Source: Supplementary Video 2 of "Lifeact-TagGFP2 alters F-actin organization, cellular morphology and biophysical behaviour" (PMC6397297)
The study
The authors deliver Lifeact-TagGFP2, a small actin-filament-binding peptide fused to a green fluorescent protein, to cultured cells, mainly human bone-marrow mesenchymal stem cells (hMSCs). They test whether this live-imaging probe itself affects the cells, and whether any effect depends on its amount.

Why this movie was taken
It is one of three long-term recordings of hMSC behaviour: untransduced cells, and cells given the probe at a multiplicity of infection (MOI) of 250 or 500. By its caption and number this is the MOI 250 movie; no label in the frames confirms the dose. The probe is delivered by an adenoviral vector with a CMV promoter. Two panels show the same field: left, what looks like a transmitted-light view; right, green fluorescence, reporting Lifeact-TagGFP2. Expression can differ between cells. Lumascope 720, 10x, one frame per hour for about 4 days (94 frames). No clock or scale bar is visible, and the time between adding virus and the first frame is not stated.

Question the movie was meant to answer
How do hMSCs given this dose of Lifeact-TagGFP2 look and move over several days, and does this vary with each cell's green signal?

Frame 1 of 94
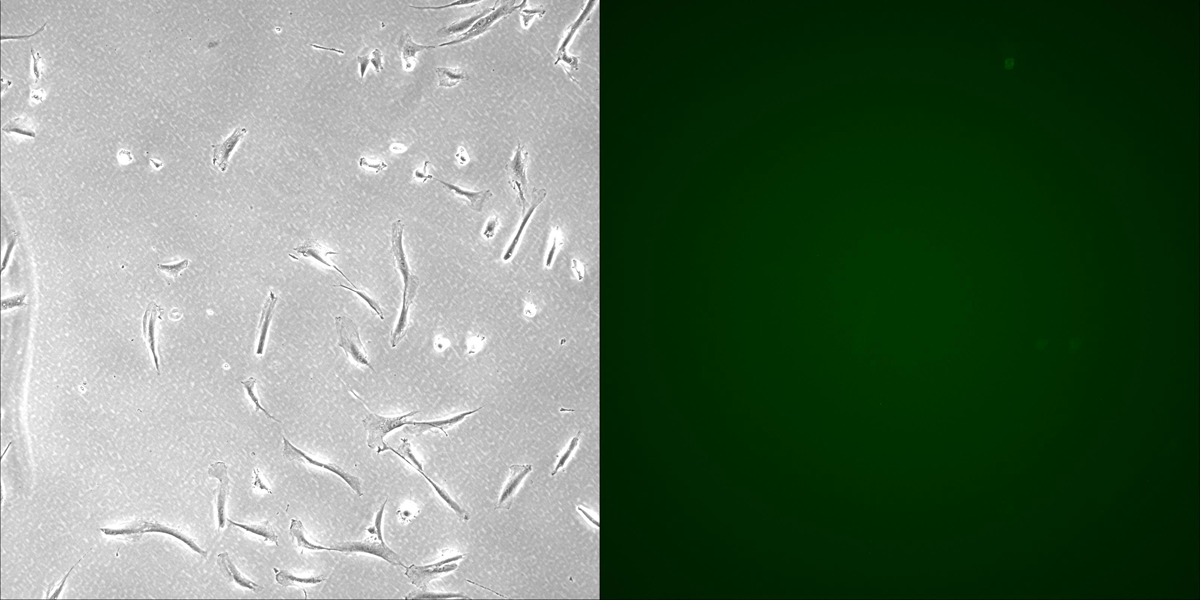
These human mesenchymal stem cells crawl on their actin cytoskeleton: filaments polymerising at the front push out a thin lamella, while stress fibres pulling through myosin II on focal adhesions generate traction and retract the tail. Lifeact-TagGFP2 binds those filaments reversibly, and in other work high levels have altered actin turnover, including by competing with cofilin. The adenovirus carries the gene into the nucleus, usually without integrating, and the CMV promoter drives strong expression. Because each cell receives its own number of vector copies, the field should become a natural dose series, which the movie can compare with cell shape and movement.

At this point the cells are adherent but sparse, so most can move with little contact from neighbours. Many are slender spindles or bipolar cells with drawn-out tails, and a few spread a broad, thin lamella at one end, the polarised form expected of migrating hMSCs. Several small, rounded, refractile cells are weakly attached, dividing or dying; one frame cannot separate these. Spread cells show no probe signal above the diffuse background, so the reporter has probably not yet accumulated. The few faint spots coincide with compact or rounded cells, and could be early expression or autofluorescence. These shapes therefore serve as a low-probe baseline, though the virus may already be inside.

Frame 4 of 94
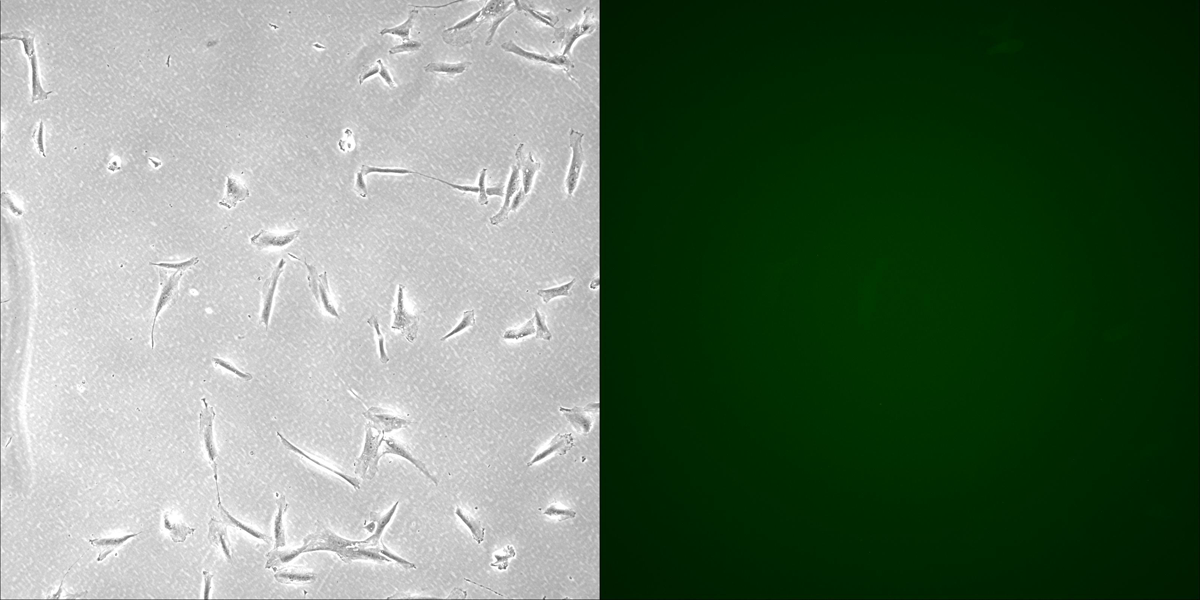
Over about three hours the hMSCs remodel freely, cycling between adhesion, protrusion and contraction with almost no detectable probe. The neighbouring pair of rounded cells right of centre flattens within an hour or two, then takes on spindle and angular shapes and separates. Those two were therefore alive and regaining adhesion, perhaps as daughters leaving mitosis or after recent plating; no division was seen. Two small bodies at upper left stay compact, so they may be dying cells or debris.

Other cells pull in long extensions: a central cell, first drawn out lengthwise, shortens to a compact wedge with a broad lamella, as expected when rear adhesions release under myosin tension. One spindle below the centre stays stretched, so the pace differs between cells.

The pair's faint spots fade as they spread, probably because the same weak fluorescence occupies a thinner body. A faint patch near the top elongates with its cell, so it is cell-associated, but early Lifeact-TagGFP2 and autofluorescence remain indistinguishable.

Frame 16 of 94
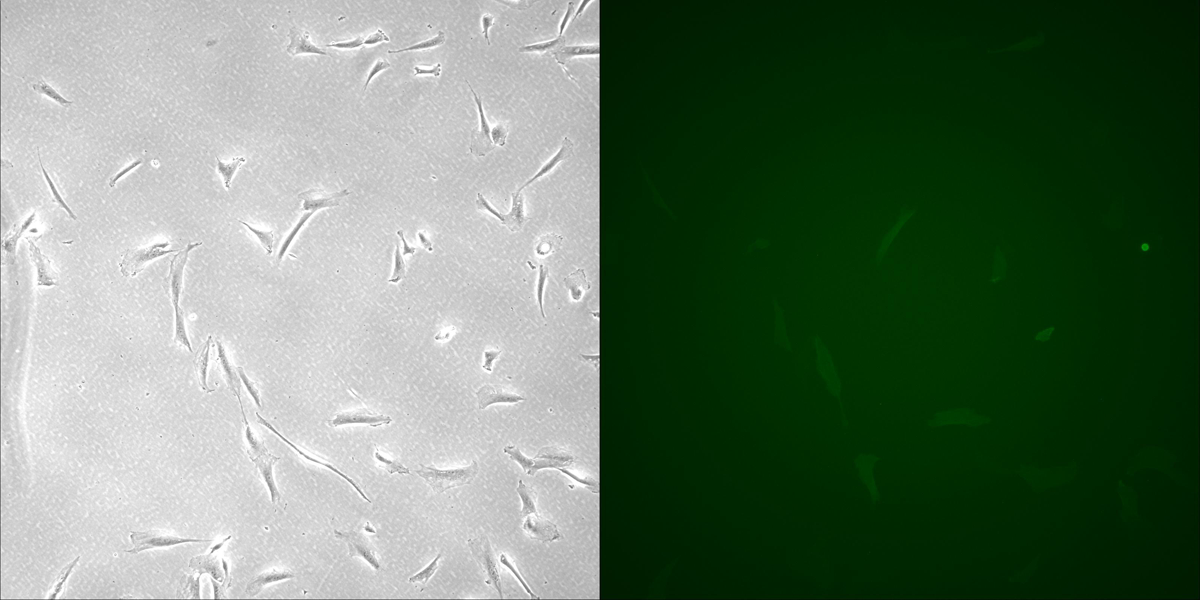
The hMSCs are now accumulating Lifeact-TagGFP2 to detectable levels, probably as vector transcripts are translated and stable fluorescent protein builds up. Over these 12 hours weak signal becomes traceable in cell-shaped outlines, including spindles left of centre and broader cells below it. The elongated patch near the top persists and strengthens, which makes early expression likelier than autofluorescence. Many neighbours remain undetectable, so unequal loading or timing is already visible.

Onset has not stopped movement. One elongated cell below the centre gains signal while travelling in one direction, then turns back, probably by re-establishing its protrusive front at the other end. Conversely, the long spindle beside it barely travels and lengthens without visible probe, so slow movement alone is no sign of probe effect.

Right of centre, a rounded cell looks brighter than its spread neighbours, partly because rounding thickens it. The brightest dot coincides with a small round body, possibly dying, so neither gives a reliable dose.

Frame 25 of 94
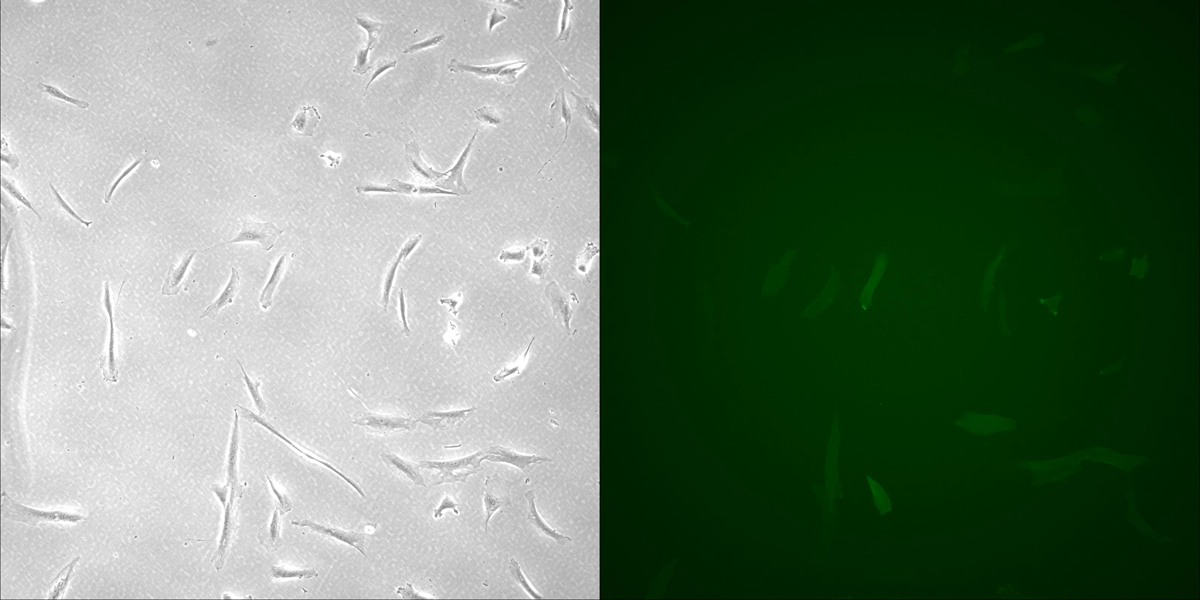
The hMSCs keep accumulating Lifeact-TagGFP2 unevenly, and at these still modest levels the more visible cells remain mechanically active. More cells now have traceable signal, including several left of centre, while many stay near background.

The central labelled spindle shows this best: it stretches, collapses to a short bright body between frames 19 and 21, then lengthens again. Rear release under myosin tension probably drives the shortening. Brightening on contraction partly reflects thickening, but it remains brighter than at frame 16 after re-extending, which suggests genuine accumulation. The rounded labelled cell right of centre is alive: it elongates and dims, recompacts and brightens, then becomes angular, with little net travel.

The broad labelled cell below centre also barely moves, but so does the long spindle without visible probe, so signal alone does not predict mobility.

The earlier bright dot vanishes within an hour, so floating debris now seems likelier than a dying adherent cell.

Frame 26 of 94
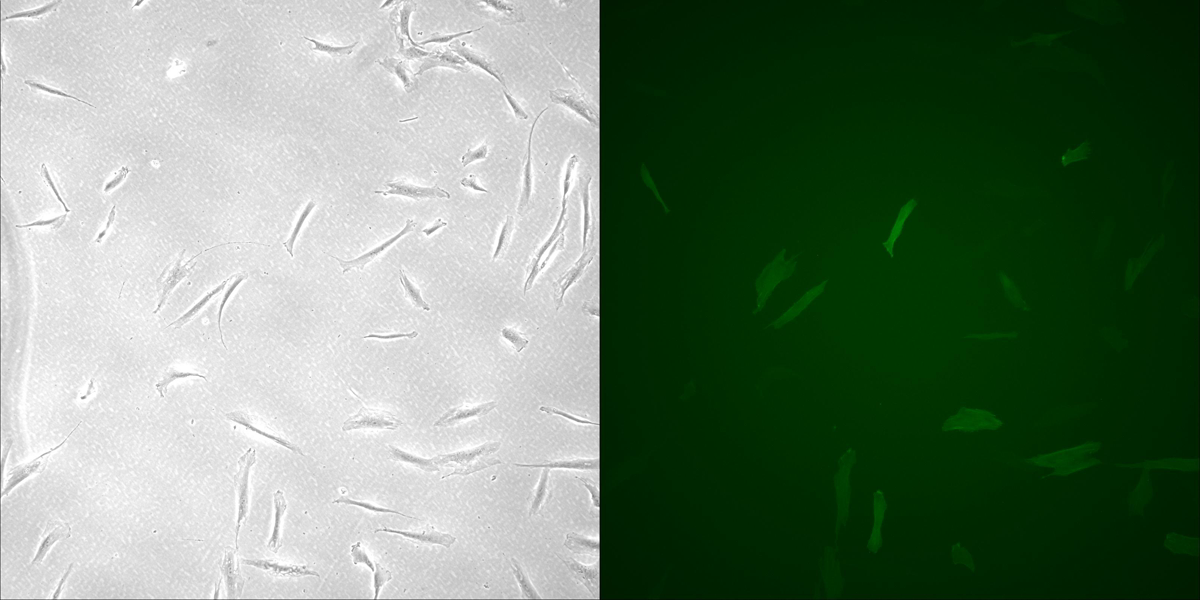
The hMSCs have probably gone on crawling and making Lifeact-TagGFP2 through a stretch of time the movie skips. Nearly every cell has a new position or shape, far beyond earlier hourly changes, and actin-driven crawling could hardly rearrange a whole population in an hour. Fixed marks on the dish keep their places, so the field has not shifted, and the companion recordings of untransduced and higher-dose cells break at the same frame; a shared recording gap is therefore far likelier than a sudden burst of motility. The broad labelled cell below centre, with a comparable group to its right, reappears almost in place, but most other cells cannot be matched securely, so this step gives no speeds, and frame-based times from here probably run short.

Across the gap, more cells show probe. The whole-cell signal of the broad cell roughly doubles while the background barely moves, consistent with many hours of continued synthesis rather than one. Labelled cells still include slender spindles and forms with broad ends, as do unlabelled ones, so no dose-related change in shape is evident yet. The rounded group right of centre is gone from its place; respreading, departure and death cannot be told apart.

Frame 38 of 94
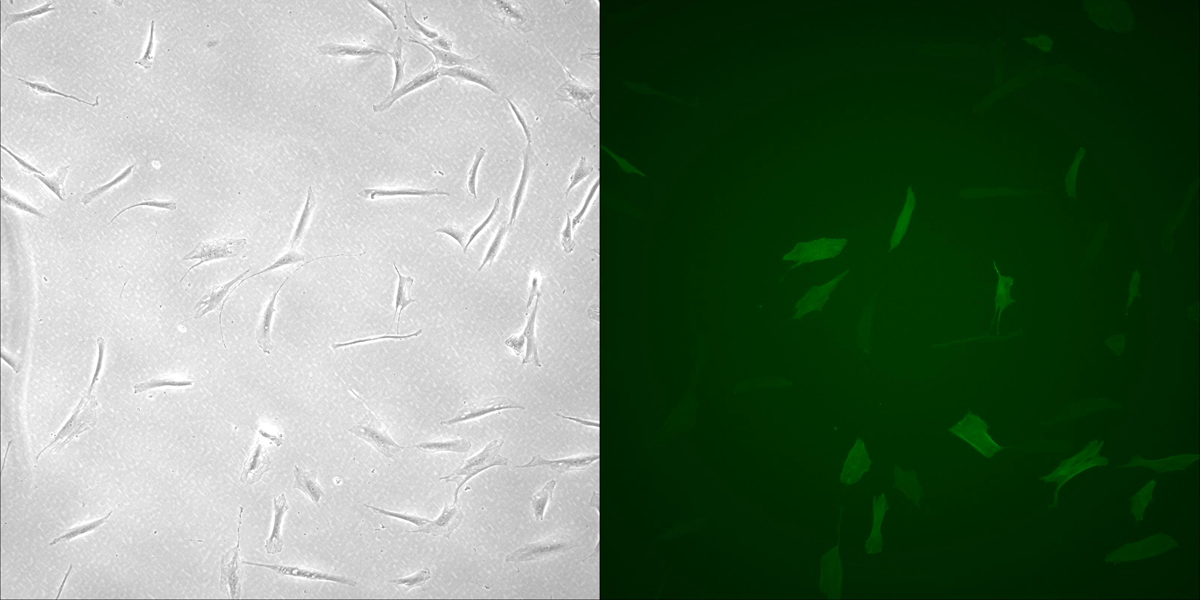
The hMSCs now hint at a split: several labelled cells mostly reshape in place, while many faint or unlabelled ones travel. The central labelled spindle hardly leaves its site, while two neighbours use its lower end in turn. A very faintly labelled one arrives from the right, touches it by frame 27, then turns and crawls downward, trailing a long thin tail; an unlabelled one slides up from the left, takes its place and stays in contact. A faint cell left of centre shuttles back and forth. The split is not clean. The strongly labelled cell left of centre advances about three-quarters of its own length while its probe nearly doubles, and a labelled cell near the left edge drifts outward, whereas a long, barely labelled spindle above centre stays put.

Staying put is not mechanical arrest. The broad labelled cell below centre turns from a lens into a wedge with bright sides, probably actin bundles under tension, though thicker edges could look similar. The labelled cell right of centre shortens, re-extends, then becomes angular with thin tails, suggesting retraction around lingering adhesions; its whole-cell signal about triples, so its brightening is mainly new probe.

Cells can again be followed between frames, which supports the earlier recording gap.

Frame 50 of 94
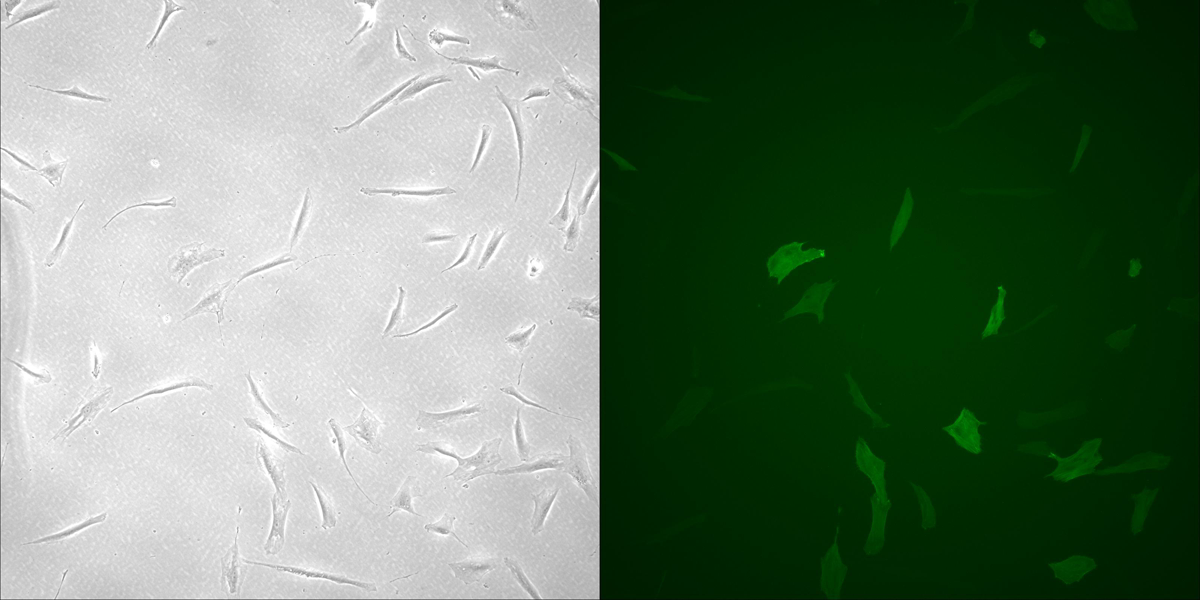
The split between labelled hMSCs that reshape in place and fainter ones that travel becomes clearer, though it remains a correlation and does not simply follow brightness: the central labelled spindle barely moves even as its whole-cell signal slips, to about a third of the brightest cell's. The broad cell below centre, still gaining probe, changes from a wedge to a many-cornered form on the same ground. By contrast, a faintly labelled spindle between them broadens toward the bottom, contracts, then re-extends well below its starting place: a full crawling cycle, probably protrusion followed by rear release.

The brightest cell, left of centre, moves without lasting direction. An intense spot appears at its outer end at frame 40, and the body then shifts that way by about half its length; another spot forms at the opposite end by frames 48–50, and the body starts back. Movement toward each spot favours actin-rich ruffles at successive fronts over retracting edges, and switching between fronts would explain its small net travel.

Lower down, a labelled cell extends to meet its labelled neighbour, and the two stay in contact.

A small refractile body near the right edge keeps its signal and stays compact; it could be dying, or alive but weakly attached. Unlabelled cells at upper right disperse and realign.

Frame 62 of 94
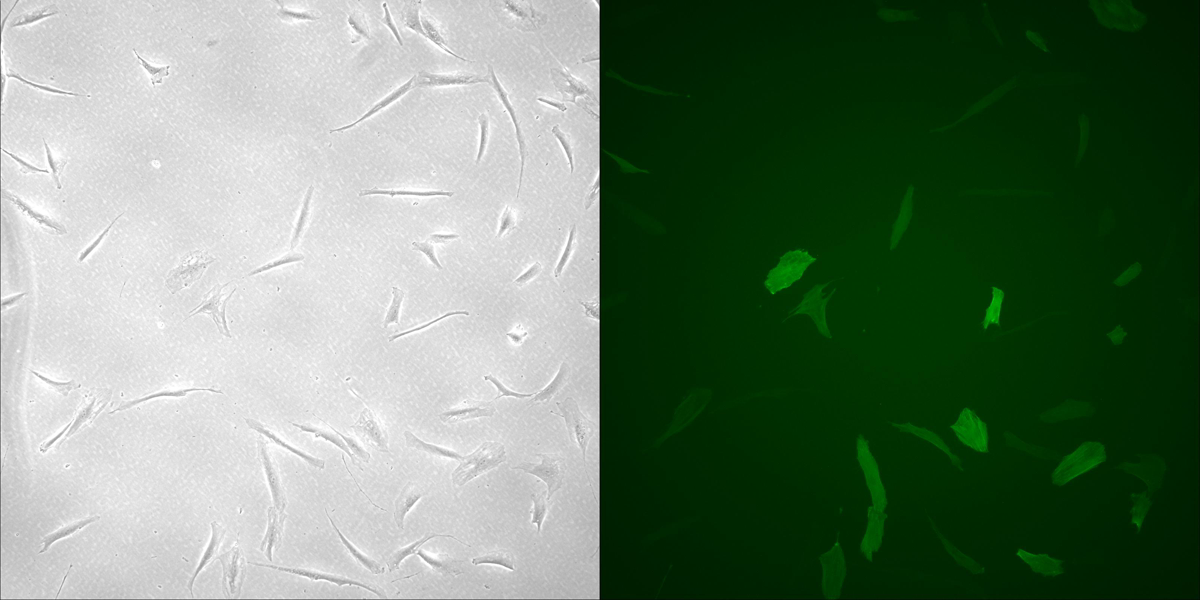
The hMSCs keep the split between anchored reshaping and travel, but label does not abolish crawling. The moderately labelled spindle between the central cells contracts, turns and re-extends toward the broad cell below centre, while an unlabelled neighbour left of centre shortens and advances. The long, barely labelled spindle above centre still stays put.

The brightest cell goes on switching fronts. It moves toward the spot at one end until about frame 55, then a new spot appears at the other end around frames 58–59 and the body returns by about a third of its length. The repeated pairing of spot and movement supports competing, short-lived fronts, and the excursions are shorter than before while its probe still rises. The broad cell below centre becomes a wedge with lengthwise streaks, probably stress fibres, so it still assembles contractile bundles. The labelled cell right of centre shortens to a stubby bar; its whole-cell signal rises by about a third with little change in area, so most of its brightening is accumulation.

The compact labelled body near the right edge flattens at frame 57 and becomes a small spindle by frames 58–62, so it is a living cell regaining adhesion. The central spindle, by contrast, keeps dimming, so probe levels are diverging between cells.

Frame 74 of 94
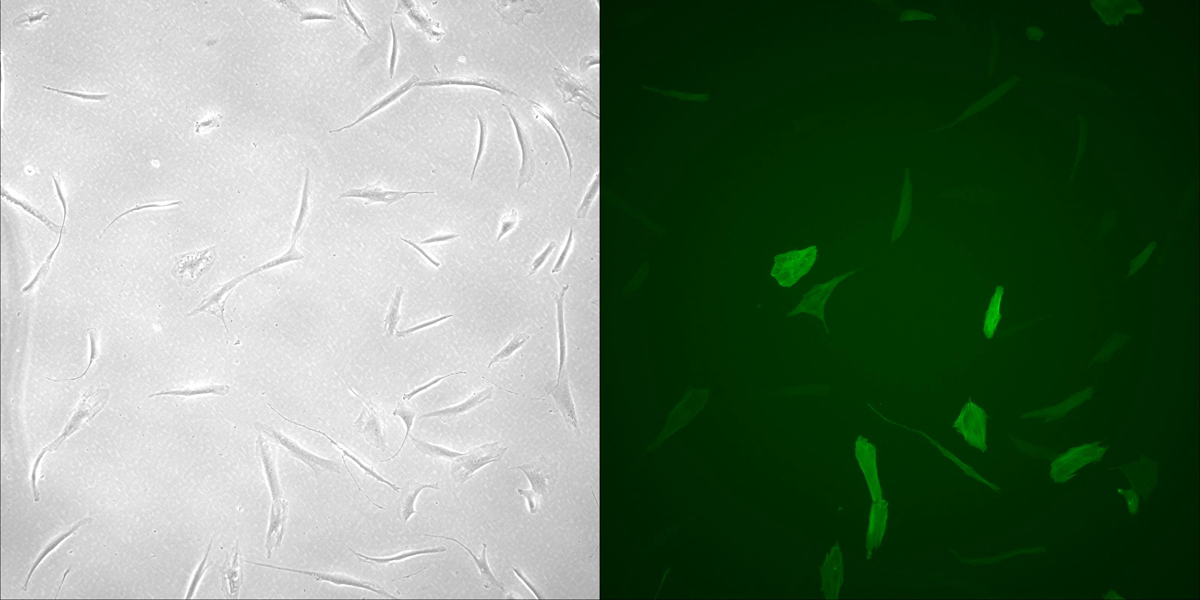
The brightest hMSC, left of centre, is slowing and changing state: its cytoplasm fills with bright, vacuole-like bodies, clearest from frame 66, and its path over these 12 hours shrinks to about a third of its length. Heavy probe load, viral or phototoxic stress, or ageing in culture could each do this; nothing here marks what the bodies are. Its signal still rises, and the labelled cell right of centre gains about a third, whereas the dim central spindle loses some: synthesis outpaces loss in some cells and not in others.

Other strongly labelled cells still reshape. The broad cell below centre narrows, grows several corners by frame 72, then draws in on the same ground. The cell right of centre lengthens with a frayed lower end, then compacts, probably retracting around lingering adhesions.

The moderately labelled spindle beside the broad cell extends at both ends until about frame 70, then stays a long thread; opposed fronts, persistent rear adhesion or a pause before retraction could explain that. The triangular labelled cell sends an arm toward the unlabelled spindle near centre, apparently touching it.

Travel continues elsewhere. A clearly labelled cell near the lower edge crawls to and fro and leaves the field by about frame 74, a faint one at upper left rounds, respreads and shifts rightward, and the long, barely labelled spindle above centre edges leftward.

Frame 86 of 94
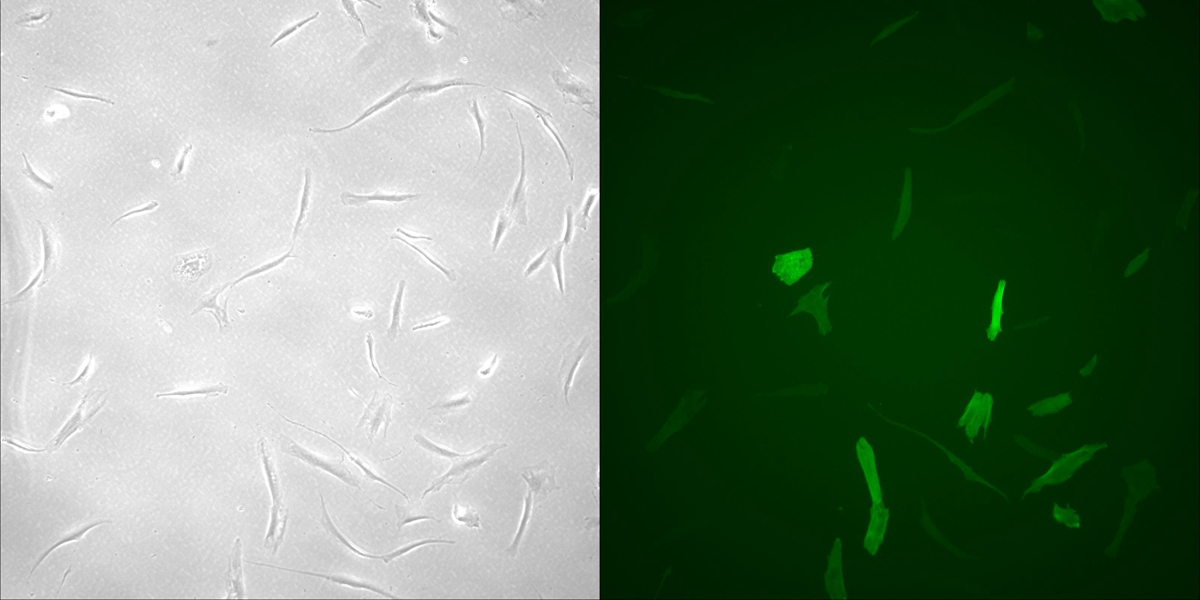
Contact now appears to reshape where these hMSCs go, while the two brightest cells nearly stop. A labelled spindle right of the broad cell below centre shortens toward it, touches it at about frame 80, and by frame 82 has pulled away and re-extended. This resembles contact inhibition of locomotion, in which contact collapses the front and a new one forms elsewhere, though one encounter could be chance. The broad cell keeps its ground but frays into prongs, probably as edges retract between lingering adhesions.

The brightest cell, left of centre and still full of vacuole-like bodies, changes only about 4% of its outline per hour, roughly a fifth of its rate around frames 26–38, so edge activity has fallen along with travel. The bright cell right of centre narrows and also quietens. Its whole-cell signal rises by about a third with only a slight gain in area, so it is still accumulating probe and is not merely thickening. The broad cell and the dim central spindle change little.

The threadlike spindle beside the broad cell still holds its tail, so a brief pause before release now seems less likely. A clearly labelled cell enters from the lower edge and shifts over the next hours, showing again that visible probe does not preclude crawling. The triangular cell withdraws its arm.

